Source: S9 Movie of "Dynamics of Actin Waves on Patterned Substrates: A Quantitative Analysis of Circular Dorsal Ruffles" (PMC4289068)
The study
The authors film circular dorsal ruffles (CDRs), actin-based waves that rise from the upper surface of cells, in live mouse NIH 3T3 fibroblasts, both on cells of natural, irregular shape and on cells forced into disk shapes by microcontact printing. They compare the wave behaviour with theoretical models of actin waves.

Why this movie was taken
It is part of the overview of CDR behaviour on cells of uncontrolled shape, here an irregular cell that is not on a printed patch. Such cells were generally the NIH 3T3 X2 variant, which forms CDRs in ordinary serum-containing medium without added growth factor; the caption does not restate the line. Single panel, phase contrast, no fluorescent marker. In phase contrast, CDR wavefronts appear dark; intensity minima match actin maxima. The clock runs from -0.4 to 6.9 min, about 3 s per frame (worked out from the clock). Negative times only mean frames before the first one in the printed figure, not a treatment. 37°C. Scale bar 25 µm.

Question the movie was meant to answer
How do the shape, extent and position of a CDR wavefront change over time on an irregularly shaped cell?

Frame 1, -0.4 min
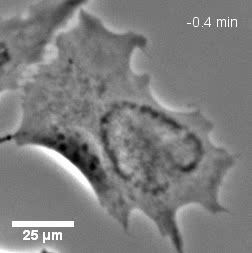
A spread fibroblast, touching a neighbour along one flank, is carrying a large circular dorsal ruffle on its upper surface. Its thin lamella is pinned at pointed corners, with concave edges between them that are probably under contractile tension. The nucleus, recognizable by several dark round bodies that are probably nucleoli, very probably lies in the thick part of the body beside the longest concave edge.

A CDR is a closed or nearly closed wall of membrane pushed up by branched actin. In other work, PI3K and Rac signalling drives Arp2/3 and WAVE/N-WASP to assemble actin at the front while older filaments behind disassemble, so the front moves without the cell moving; closing rings can feed macropinocytosis. CDR fronts usually reverse when they approach the nucleus or the cell edge (PMC5481797). Actin-wave models treat the cytoplasm as an excitable or bistable medium, and the movie tests how such a front changes shape, extent and position within an irregular outline.

The wave is already mature here: its dark, actin-rich front encloses an area roughly 40 µm across, well inside the cell margin, with one flank passing close to the nucleus and the other close to a deep concave edge. The front is not uniform. It is strong along the long flanks, beaded at the end facing the broad granular cytoplasm, and broken toward the tapering processes. A smaller arc bulges toward the spiky margin, separated by a gap, which suggests either two fronts joining or one front breaking up. A single frame cannot show whether the ring is expanding or contracting.

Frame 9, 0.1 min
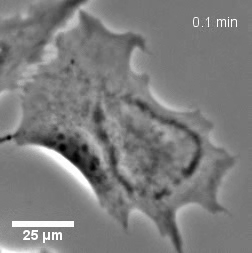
The ruffle is expanding at its ends while its sides nearly stall, and its front is being rewired: one gap heals as another opens. In half a minute the end facing the broad granular part of the cell advances about 3 µm and the process-facing end about 2 µm, but the nucleus-side flank creeps outward only about 1 µm and the front beside the deep concave edge moves less than that. The cell margin hardly moves, so this is actin assembling ahead of the front, not the cell spreading.

Beside the spiky margin, the small arc and the neighbouring flank merge into one smooth, dark front by about -0.1 min. That settles the earlier question for this gap in favour of joining. Active zones probably recruited the weak stretch between them, as excitable or bistable models allow.

At about the same time, the front fades at the corner facing the broad granular part of the cell, leaving two free ends. Disassembly has probably outpaced Arp2/3-driven assembly there, perhaps because actin or its activators are locally limited. A ruffle lying too flat for phase contrast is also possible. Toward the tapering processes, the nucleus-side flank lengthens, but that end stays beaded and incomplete.

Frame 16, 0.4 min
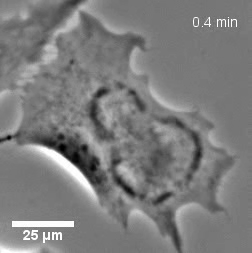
The ruffle is being remodelled from one long loop into a two-lobed, pinched outline. Both long flanks break at roughly the same level. The margin-side flank parts first, beside the deep concave edge, and the nucleus-side flank then thins until only a faint bridge remains. The broken ends turn slightly inward, so the waist no longer advances while the ends of the ruffle keep pushing outward.

Meanwhile the corner facing the broad granular body rebuilds: dark segments appear there and form a nearly closed cap about 5 µm farther into the body. That loss was therefore transient, which weakens my suggestion of a lasting local shortage of actin or its activators. Toward the processes, the front sharpens and edges outward, but the end of the spiky-side arc fades.

Assembly is probably failing where the front is squeezed between the close cell edge on one side and the nucleus, within about 3 to 4 µm, on the other, while fresher cytoplasm still supports it elsewhere. In other work, CDRs usually turn back near either boundary (PMC5481797). Edge tension is a weaker explanation, because fibroblast CDRs form and move normally with myosin II inhibited (PMC3080874). The cell outline barely moves.

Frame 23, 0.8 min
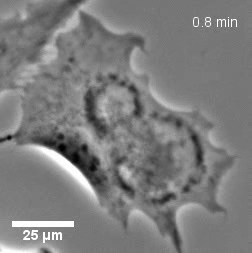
The ruffle now expands in some sectors while it withdraws in others. The lobe facing the broad granular body pushes its cap about 4 µm farther into that body and its outer flank about 2 µm, while the waist end of its flank beside the deep concave edge swings inward by about 2 µm; the upper part of that flank still edges outward. The lobe becomes a rounder, nearly closed ring, open only toward the waist. The waist is therefore beginning to retreat, not just stalling.

In the other lobe, the nucleus-side arc reverses: it shortens, thins and moves inward by about 1 µm, and the gap beside it widens. The process-facing segment lengthens, while the spiky-side arc breaks into beads at both ends. Beads also extend its lower end toward the processes, partly reversing the earlier fading.

Disassembly or inhibition is probably overtaking Arp2/3-driven assembly patch by patch, as an excitable system with local recovery would allow. Beading could also reflect folding of the membrane wall. The nearly fixed cell outline argues that whole-cell contraction is not drawing the front inward.

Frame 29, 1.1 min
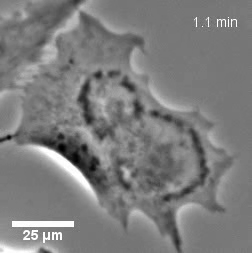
The two lobes are diverging in how well they sustain actin assembly. In the lower lobe, the beads between the spiky-side arc and the process-facing segment fuse by about 1.0 min into one smooth front, which edges outward by 1 to 2 µm. Active patches probably recruited the weak stretch between them, as at the earlier join. The beading was therefore probably patchy assembly rather than the start of decay. On the nucleus side, the opposite happens: the arc fades, shortens and draws about 1 µm farther inward, and the process-facing front loses its adjoining end, widening the gap.

The upper lobe's outer flank pushes about 2 µm into the granular body, but its waist end lags, detaches and blurs into a diffuse patch, probably disassembling actin. Beside the concave edge, the opposite flank splits in two and its waist end no longer moves inward, so the retreat I described has stalled. Darker beads now almost bridge the waist there. The cell outline stays nearly fixed, so these changes reflect local actin turnover.

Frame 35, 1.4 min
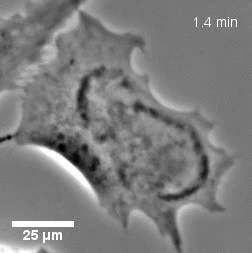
The ruffle is consolidating into fewer, longer fronts: the waist beside the concave edge heals while the cap above it dissolves. The lower fragment of the upper lobe's split flank fuses through the beads with the spiky-side arc, making one continuous front from the waist round to the processes. Active patches have probably again recruited the weak stretch between them, although this joined stretch hardly advances.

The flank's other fragment shrinks to a spot, and the neighbouring cap beads fade. The one closest to the outer flank joins it, leaving a crescent facing the granular body. Its waist end thins, and the diffuse patch below shrinks, consistent with actin disassembly.

The process-facing front smooths, edges outward by about 1 µm and regains 2 to 3 µm at its granular-body end, so the loss I noted there was temporary. The nucleus-side arc keeps fading as it draws back from the nucleus by about 1 µm more. It has now moved inward for nearly a minute, so this sector is a contracting front as well as a dying one. The cell outline stays almost fixed.

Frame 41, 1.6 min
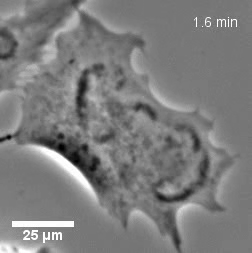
The ruffle fragments again: the long front that had just formed from the waist round to the processes breaks into three within about 10 s. So the consolidation I described was short-lived. The stretch beside the concave edge fades first, leaving a gap of roughly 8 µm and a short waist arc whose broken end bends inward. A smaller break then splits the spiky-side front, with the two ends slightly offset. Free ends that lag behind or curl inward are expected when a wave fails locally in an excitable medium, and actin disassembly has probably outrun Arp2/3-driven assembly there.

The process-facing front, by contrast, stays strong, and its nucleus-side end hooks inward as new dark front forms, while the nucleus-side arc nearly vanishes about 5 µm inside its farthest advance. In the other lobe, the outer crescent persists, and the diffuse patch below it condenses into a short bar.

On the neighbouring cell, a dark, ring-like front also becomes distinct, probably its own CDR. The first cell's outline hardly moves.

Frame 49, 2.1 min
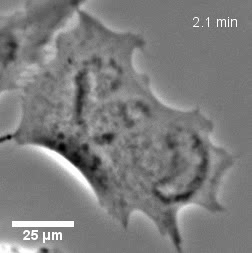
The ruffle stops expanding in most sectors and reorganizes in place, with actin lost at the old fronts and gained in patches behind them; only the upper lobe's faint, beaded cap still creeps about 2 µm into the open lamella. The short waist arc shortens and blurs by about 1.8 min, probably as disassembly outpaces assembly. From about 1.9 min, dark material condenses just inside it, and together they outline a small, incomplete loop a few micrometres across. This could be local re-excitation of recovering cytoplasm or a free end curling inward; folding of the collapsing membrane wall is also possible.

In the lower lobe, the spiky-side break heals by about 1.8 min into one crescent, so that failure was brief. The crescent barely advances, however, and its waist-side end fades while patches darken inside it.

In the upper lobe, the outer crescent thins and loses its hooked end, as beads return in a faint arc toward the concave edge. The bar below darkens, so the diffuse patch I read as disassembling was probably still supporting assembly. The neighbour's ring loses its clear centre, but its rim facing the first cell stays dark.

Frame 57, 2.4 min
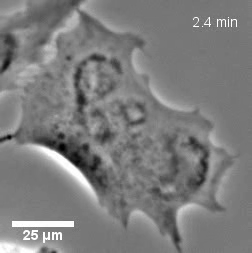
The ruffle is now resolving into separate, smaller rings while its formerly strongest sector collapses. In the upper lobe, the outer crescent joins the returning beads by about 2.2 min, making a smooth cap that bends toward the concave edge and creeps about 2 µm farther into the upper lamella. The crescent's waist-side tail fades, and a fainter, later-weakening inner side leaves an incomplete ring about 18 µm across. Active patches have probably recruited their neighbours again.

At the waist, the small loop gains its missing side by about 2.3 min and becomes a nearly closed ring 8 to 9 µm across. That favours organized re-excitation or curling of a free end over random membrane folding. The bar nearby loosens into a faint arc.

In the lower lobe, the process-facing front fades from about 2.2 min and draws back by about 1 µm, probably as actin disassembly overtakes assembly; the spiky-side front stays dark but turns beaded. The neighbour's dark rim sharpens into a crescent, so its ruffle is still active. The cell outline holds.

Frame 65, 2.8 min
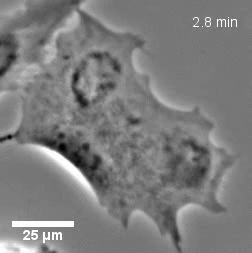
The cell keeps one compact ring in its upper lobe while its other fronts lose shape. There the ring sheds its waist-side tail and edges 1 to 2 µm outward on its granular-body flank and upper side. Its inner side, which I had described as weakening, darkens again from about 2.6 min as short segments, so a compact, nearly closed ring about 20 µm across takes shape. Actin assembly has probably been re-excited on the inner side.

The small waist ring does not last. By about 2.6 min its sides fade, leaving a short bar on the process-facing side that then shrinks. Because those sides fade almost in place, local actin disassembly fits better than inward contraction; closure around a macropinosome remains possible, but no vesicle is visible. The faint arc between this ring and the nucleus also dissolves.

In the lower lobe, the process-facing front disappears and the spiky-side front blurs as its clear interior darkens. The ruffle there is therefore changing form rather than vanishing. This could be actin reassembling behind the stalled front, or the membrane wall collapsing inward. The cell outline holds.

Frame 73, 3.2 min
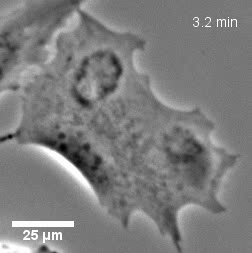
The cell now sustains two compact rings. In the upper lobe, the short segments on the inner side join into a smooth, dark arc facing the concave edge, which edges outward by up to 1 µm, and the ring closes more fully. Its granular-body flank thins, and the middle of that flank draws in by 1 to 2 µm while its waist-side part holds, so actin assembly is probably shifting across the ring rather than expanding it evenly.

In the lower lobe, the spiky-side front draws back by 1 to 2 µm and dissolves into a diffuse patch. Behind it, dark clumps thicken from about 3.0 min and by 3.2 min outline a ragged ring about 14 µm across on the waist-facing side. Re-excitation of recovering cytoplasm probably explains this better than simple collapse, though folding of the falling membrane wall could contribute.

The waist bar vanishes by about 3.0 min without a visible vesicle, consistent with disassembly. The neighbour's crescent breaks into patches. The cell outline holds.

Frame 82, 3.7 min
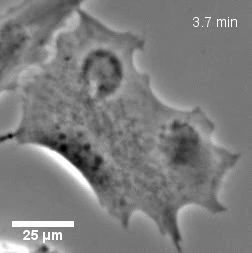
The cell's upper ring is now contracting from one side. The granular-body flank draws inward by about 2 µm, while the front facing the concave edge stays almost in place. The waist-side tip stays dark until about 3.4 min and is largely gone by 3.6 min. This leaves a rounder ring about 16 by 19 µm, still open toward the waist. Actin at the tip has probably disassembled in place, while the remaining flank retreats as a front. The outline holds, so whole-cell contraction is unlikely.

The lower ragged ring did not persist: its clear interior fills with a compact dark patch by about 3.6 min, as the diffuse material toward the processes fades. The patch's boundary draws back from the spiky margin by about 3 µm, and it gains a sharper rim on that side and beads toward the waist. This revives inward folding of the membrane wall as an explanation alongside re-excited actin assembly; a contracting wave front would also draw back in this way. Macropinocytic closure is possible in both lobes, but no vesicle is visible. The neighbour's patches soften without disappearing.

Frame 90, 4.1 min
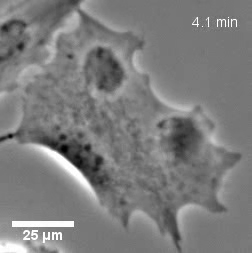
The cell's upper ring keeps contracting slowly from its granular-body side, by about 2 µm, while it fills in as the lower one did before it. From about 3.8 min its clear interior darkens and the opening toward the waist disappears, leaving a mottled oval about 15 by 18 µm. Because the outline shrinks only slightly as the interior fills, the front did not simply travel to the centre. Ruffle membrane probably folded inward over the interior, or actin assembled behind the front. Both may contribute, and phase contrast cannot separate them. No vesicle shows that the ring sealed into a macropinosome.

In the lower lobe, the ruffle is migrating: the patch loses about 8 µm from its process-facing end while its leading side advances about 2 µm toward the concave edge. Waist-side beads condense there, and by about 4.1 min a thin arc links them to the patch. This favours renewed actin assembly over collapse alone.

The neighbour's softened patches sharpen into a beaded ring by 4.1 min, so its ruffle has been re-excited. The outline holds.

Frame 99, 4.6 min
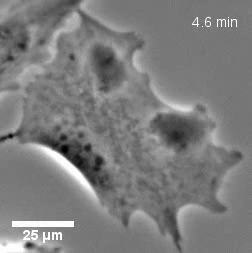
The cell's two filled-in ruffles now behave differently: the upper one goes on shrinking from one side, while the lower one moves by growing on one side and losing the other. In the upper lobe, the granular-body flank draws in by about 2 to 3 µm as the concave-edge side barely moves and the far end pushes about 2 µm deeper into the upper lamella, narrowing the oval to about 12 by 20 µm. Its mottling blurs into a smoother patch, consistent with folded ruffle membrane settling and actin disassembling, though phase contrast cannot separate the two.

In the lower lobe, the clear pocket between the waist-side beads and the patch fills by about 4.4 min. The patch then lengthens by 5 to 6 µm toward the waist, while its process-facing end retreats by about 4 µm. New actin assembly on the waist side fits this better than collapse alone. No macropinosome is evident.

The neighbour's ring breaks into scattered spots from about 4.4 min, probably as its front loses actin. The first cell's outline largely holds, apart from small changes at the spiky margin.

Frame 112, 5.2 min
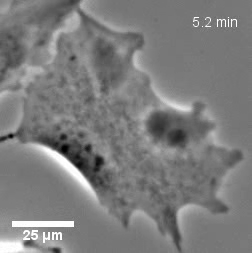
The cell's two ruffles are separating in fate: the upper one is dissolving while the lower one reorganizes into two compact bodies. The upper patch pales steadily from about 4.8 min and its edges blur, yet its extent hardly changes, so the shrinkage I described has given way to loss in place. Actin is probably disassembling throughout as the folded membrane flattens.

In the lower lobe, the waist-side end rounds up and advances by about 2 µm. By about 5.0 min it darkens into a second dense body beside the existing core, with a paler cleft between them, as the spiky-margin side thins. New actin assembly probably continues toward the waist, though gathering of ruffle membrane would look similar. Neither body is phase-lucent, so macropinosome formation remains unproven.

The cell extends small, blunt protrusions at its spiky margin and broadens some corners, perhaps using actin freed from the ruffles. The neighbour's spots rejoin into a smooth, dark arc by about 5.0 min, another brief re-excitation, before blurring into a smudge by 5.2 min.

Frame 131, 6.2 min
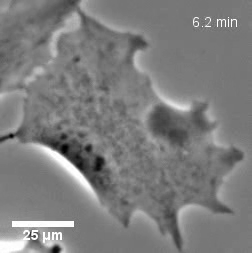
The cell is ending this round of ruffling. The upper ruffle fades in place until only ordinary granular cytoplasm remains by about 5.9 min, supporting actin disassembly and membrane flattening rather than inward travel. No phase-lucent vesicle is left behind there.

The lower ruffle outlasts it but is weakening. Its two dense bodies pale, and the cleft between them becomes shallow but is still visible at 6.2 min. The core nearest the processes fades most, while the waist-side part spreads about 2 µm toward the concave edge. Actin is probably being lost overall, with some assembly or membrane settling continuing on that side. From about 5.9 min a small bright dot, roughly 1 µm across, stands just outside the fading core and stays there. It could be a small macropinosome, but an ordinary vesicle would look the same.

At the margin, the cell sharpens and darkens several corners, some extending about 2 µm, and the spiky protrusions thicken. Actin or Rac activity freed from the ruffles might support this, but the timing alone cannot show it. The concave edges between corners hold, consistent with continued tension. The neighbour's smudge also disappears.

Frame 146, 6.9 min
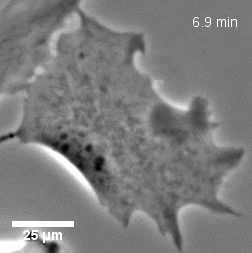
The cell is still dismantling its last ruffle, but slowly, and ends the recording with a residue rather than a complete loss. In the lower lobe, the core nearest the processes keeps fading and by about 6.5 min the cleft is gone, leaving one pale patch whose former core is only a thin, uneven band. The waist-side part pales more gently against the concave edge and stops spreading; its outer boundary draws in by about 1 µm. Actin disassembly and membrane flattening probably now outweigh any assembly there. The small bright dot beside the former core persists to the end without growing or moving far, so a small macropinosome is possible but unproven; no large one appears. No new front arises in the upper lobe, which may be refractory or simply below threshold.

Protrusion at the margin becomes selective. Beside the patch, the cell merges small spikes into a dark, blunt lobe that advances by about 2 to 3 µm, probably by Arp2/3-driven assembly, while one neighbouring spike thins. A pointed corner near the processes lengthens by about 3 µm, but the corner above the deep concave edge narrows and loses its outward tip. Local adhesion and tension therefore probably matter as well as any actin released by the ruffles.

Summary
In other work, a CDR is a travelling wave of Arp2/3-driven actin that lifts the dorsal membrane, with disassembly following behind. Here one mature ruffle, roughly 40 µm across, expanded inside an almost fixed cell outline and then broke up. The front facing the granular body and upper lamella travelled about 13 µm by 1.1 min and about 7 µm more by 2.4 min. The spiky-side front gained only 2 to 3 µm before drawing back, and the nucleus-side front reversed at about 0.4 min, 3 to 4 µm short of the nucleus, and retreated about 5 µm before vanishing. From 0.4 min the ruffle pinched into two lobes, whose gaps repeatedly healed and reopened, probably through local excitation and recovery. By 2.4 min an upper ring, a short-lived waist ring and a lower front were separate. Both lobes filled in by 4.1 min. The upper ruffle contracted from one side until about 4.6 min and then faded in place by about 5.9 min. The lower one migrated to the concave edge and persisted as a pale residue at 6.9 min, while several corners of the cell protruded.

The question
The movie answers it clearly for one cell's later ruffle, but only partly overall, because initiation and final loss fall outside the recording. Shape changed from one elongated loop (-0.4 min) to broken lobes (1.1 min), separate rings (2.4 min), filled ovals (4.1 min) and a residue (6.9 min). Extent first grew, then fell as sectors vanished and the upper ring contracted. Position shifted unevenly: fronts heading into open lamella advanced far, while those facing the nucleus, the concave edge and the spiky margin stalled or turned back. This matches reports that CDRs usually reverse near the nucleus or cell edge (PMC5481797). It suggests that cell geometry shapes the wave, but one unlabelled cell cannot show that it does, or decide between models.

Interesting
1. The ruffle pinched where it lay between the deep concave edge and the probable nucleus (0.4 min). The two boundaries may each have turned the wave back, or the narrow lamella may have lacked actin. Edge tension is less likely, because CDRs in fibroblasts persist under myosin II inhibition (PMC3080874). Confidence is moderate for the place and low for the cause. Printing cells with graded necks, with the nucleus near or far from the neck, while imaging F-actin would separate these.

2. Both rings filled in (3.6–4.1 min) and left no large phase-lucent vesicle, although a small bright dot appeared beside the lower ruffle from about 5.9 min. In another cell of this study, a collapsing CDR left obvious bright vesicles. In other work, CDRs that break up into irregular waves fail to form macropinosomes (PMC5481797). The filling is clear, but its cause is uncertain, and the dot may be a small macropinosome or an unrelated vesicle. Actin and membrane reporters imaged in 3D, with fluorescent dextran uptake, would distinguish these.

3. Some corners and a blunt lobe protruded as ruffling declined, although one corner had already extended by 4.1 min. Peripheral protrusions may compete with ruffles for actin or Rac, or the two may be independent. Confidence is low. Rac biosensor imaging during local optogenetic Rac activation or inhibition would test for competition.

